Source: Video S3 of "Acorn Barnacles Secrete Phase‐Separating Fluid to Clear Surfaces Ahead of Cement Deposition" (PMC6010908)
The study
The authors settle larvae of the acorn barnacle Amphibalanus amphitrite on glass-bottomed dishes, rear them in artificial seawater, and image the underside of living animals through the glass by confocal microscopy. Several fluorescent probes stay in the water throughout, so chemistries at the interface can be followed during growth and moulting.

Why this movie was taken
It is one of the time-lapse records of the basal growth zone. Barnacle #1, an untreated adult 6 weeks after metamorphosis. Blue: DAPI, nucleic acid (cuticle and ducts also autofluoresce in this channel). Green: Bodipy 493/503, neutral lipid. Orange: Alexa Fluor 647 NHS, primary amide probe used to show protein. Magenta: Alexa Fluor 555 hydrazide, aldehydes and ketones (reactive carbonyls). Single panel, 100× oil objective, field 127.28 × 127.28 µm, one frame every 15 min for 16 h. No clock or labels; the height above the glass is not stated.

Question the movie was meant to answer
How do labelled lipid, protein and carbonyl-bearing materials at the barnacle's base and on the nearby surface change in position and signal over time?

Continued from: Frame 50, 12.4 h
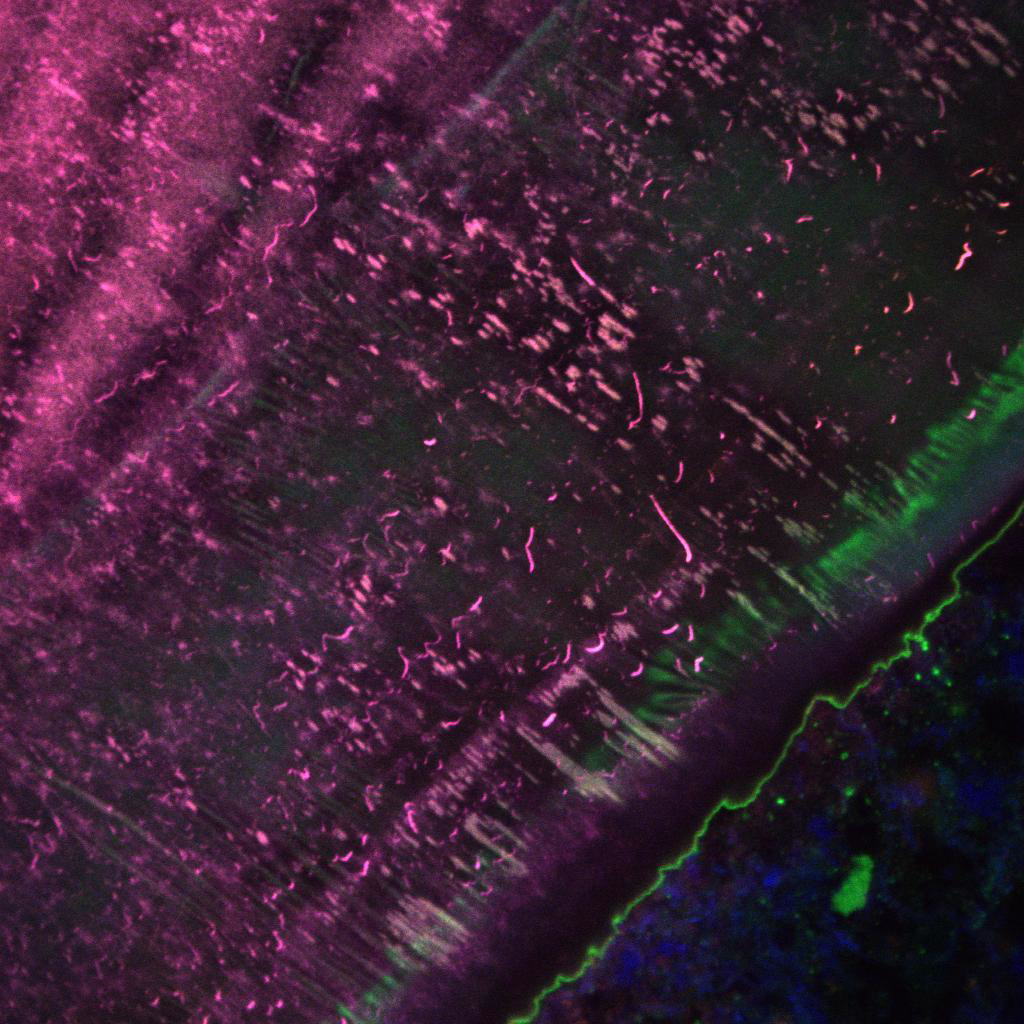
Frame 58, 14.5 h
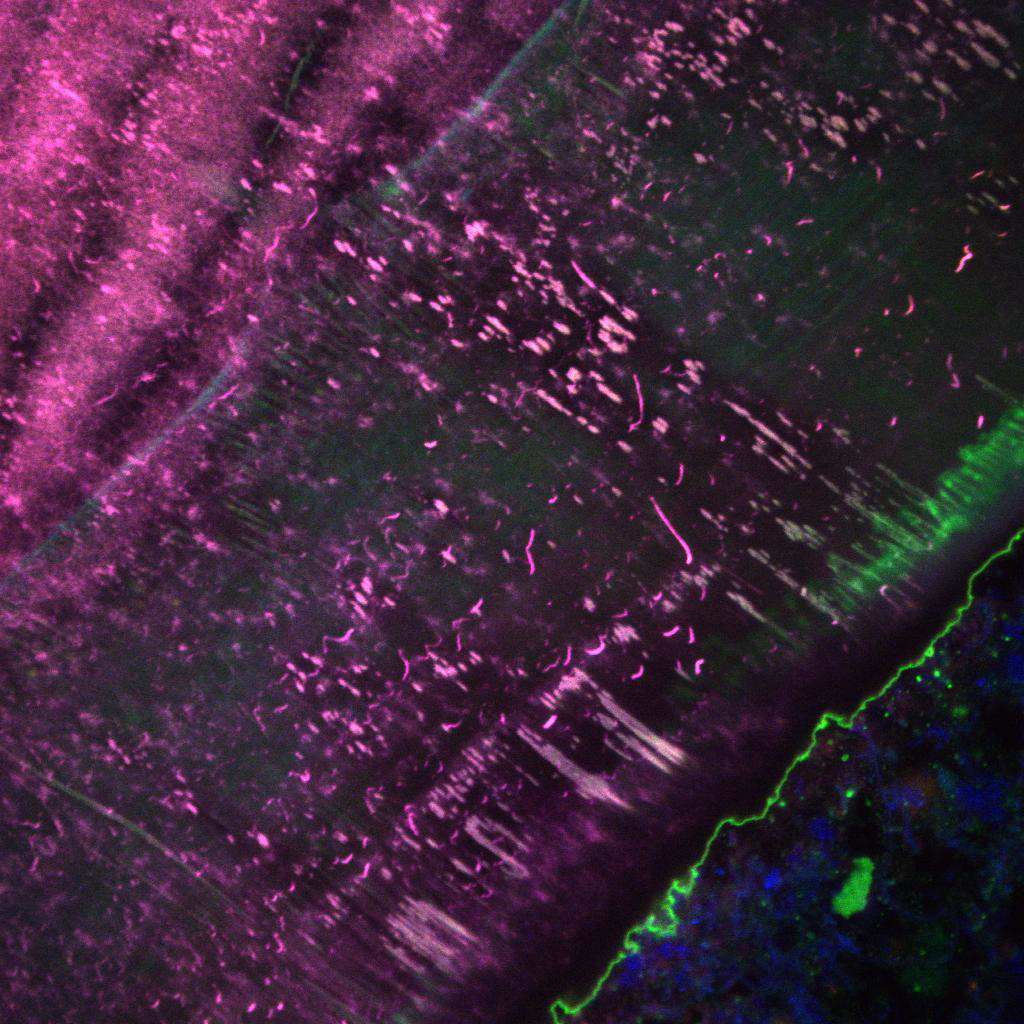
The base is finishing the switch in its rear growth band, now along the half that had persisted, while the rim pauses and restarts. The front gains only about 2 µm in two hours: it nearly stalls from about 12.7 to 14.0 h, then moves roughly 1.5 µm in the last half hour. Bodipy-rich pleats stay strong until about 13.7 h. By 14.5 h they have nearly gone from the middle of the margin and survive only farther along it, where the band's inner edge has moved outward by several micrometres and uncovered stationary streaks. The change passes along the margin like a zipper, leaving a hydrazide haze. Pleated lipid persists there in the companion recording at another focal height, so the lipid-rich layer is probably lifting from the surface plane and leaving cuticle or cement beneath it.

The lipid front beads from about 13.5 h, during the stall, and folds into loops by 14.2–14.5 h as the advance resumes. Beading starts before most of the rear fading, so that loss is unlikely to be its trigger. Lipid may pile up while the rim waits, then be thrown into loops when it moves.

Farther back, the duct-like line parallel to the margin becomes nearly continuous and stays fixed on the substrate, while the radial streaks fade.

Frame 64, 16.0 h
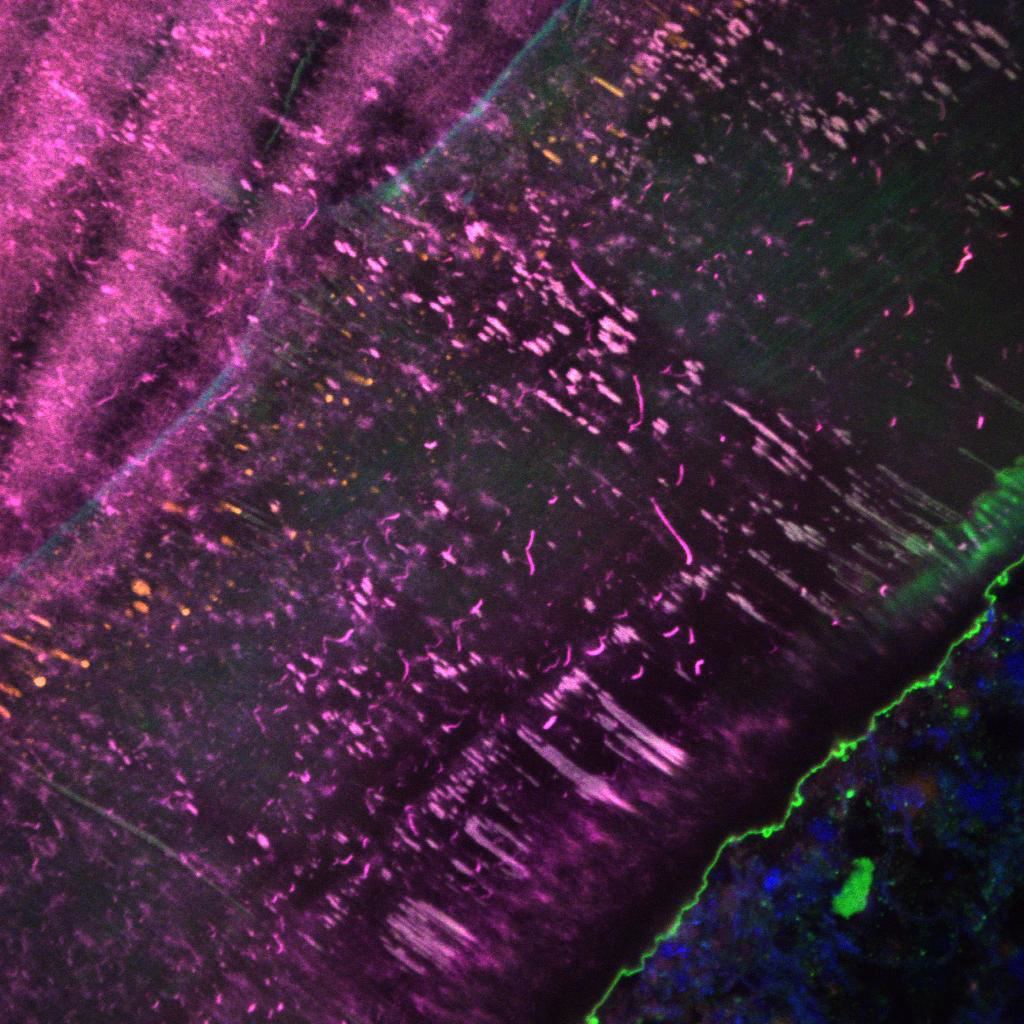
The barnacle has probably begun releasing protein well behind its rim. Droplets and short streaks strong for NHS and weak for hydrazide first appear mainly at one end of the older base at 14.7 h, spread along it by 15.0 h, and increase about fivefold in number by 16.0 h. They form a broken row roughly 10 µm outside the duct-like line and 70–80 µm behind the front. Neighbouring bodies stay fixed and sharp, so these are new deposits or fresh labelling, not a focus shift. Barnacle cement is protein-rich, so this may be cement reaching the glass, on ground the rim crossed before recording began. The nearby duct is a possible source, but no connection or flow is visible. In this species adhesive has also been found at the interface in advance of new ducts [PMC11293433], so secretion by the epidermis remains possible. The earlier reading of the growth band's haze and streaks as cement is less secure.

The rim advances about 2–3 µm and passes the DAPI-positive filament. Its lipid front looks thin at 14.7–15.5 h, then beaded and brighter from 15.7 h, but the stationary outer lipid deposit dims and brightens with it, so part of that change is probably focus. The Bodipy pleats keep retreating along the margin in this plane; their partial rebrightening may have the same cause.

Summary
An acorn barnacle enlarges its base by advancing its rim across a fouled surface, with a Bodipy-rich lipid front at the outermost edge. The front advanced about 30 µm in 16 h. It stalled at 1–2 h, ran fastest from 2.3 to 6.3 h (about 3 µm/h), then slowed to 1–1.5 µm/h after 10.4 h, with another near-stall at 12.7–14.0 h. It repeatedly beaded and looped around obstacles, as an immiscible fluid edge might. It crossed a protein-labelled mat without pushing it forward. Mat signal disappeared at the front, leaving a dark strip, although it also dimmed ahead of contact.

Behind that strip, a Bodipy/DAPI band widened from 4.3 to 8.4 h and formed lipid-rich pleats by 10.4 h. From about 11.7 h the pleats retreated along the margin in this plane, leaving hydrazide haze and stationary streaks. Farther back, cross-folds slid outward and spread apart, then gave way to radial streaks between 7.9 and 8.1 h, so the basal sheet was stretched and then abruptly reorganised. From about 10.4 h a stationary, duct-like line emerged on older base, and from 14.7 h protein-labelled droplets, possibly cement, appeared just outside it.

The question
The movie answers this partly. Position is clear: the lipid front moves outward with the rim, while mat features and most hydrazide-positive bodies stay fixed. Protein signal falls as the front crosses the mat (3.0–8.4 h), then reappears as droplets far behind (14.7–16.0 h). Carbonyl-bearing bodies persist beneath the animal, and hydrazide signal roughly doubles across the older base, which could be new carbonyls or slow probe accumulation. The lipid pleats leave this plane but persist in a companion recording of the same field at another focal height, so they are lifted more than lost. The sequence fits published work in which an oxidant-rich hydrophobic fluid clears microorganisms ahead of growth [PMC11293433]. It does not prove it: bleaching, focus and probe access affect signal, the front's brightness partly follows that of a stationary lipid deposit, and no oxidant, removed material or control surface is visible. This is one animal.

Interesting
1. The folds switch from parallel to radial within 15 minutes, and similar streaks appear in the same frame at another focal height. This may be a moult step in which stretched cuticle lets go or is replaced. Confidence is high for the switch and low for its cause. Z-stacks every minute through staged moults, with fold tracking and a chitin label, would test it.

2. Streaks aligned toward the rim are exposed where the pleats retreat (12.4 and 16.0 h), and resemble clusters already on older base at 0.0 h. Pleats may mould cement or cuticle into repeated patterns. Confidence is moderate for the match and low for moulding. Correlative electron microscopy and pulse-labelling in successive growth increments could show when and from what the streaks form.

3. The new droplets label strongly for NHS but weakly for hydrazide, unlike their neighbours, and form a row about 10 µm outside a line that matches a branched duct in the companion recording. They may be fresh cement, delivered by that duct or by epidermis, that gains carbonyls as it ages. Confidence is high that the signal is new, moderate for the duct, low for cement or ageing. Cement-protein antibodies, dye filling of the duct and timed hydrazide pulses, with and without antioxidants, would test this.

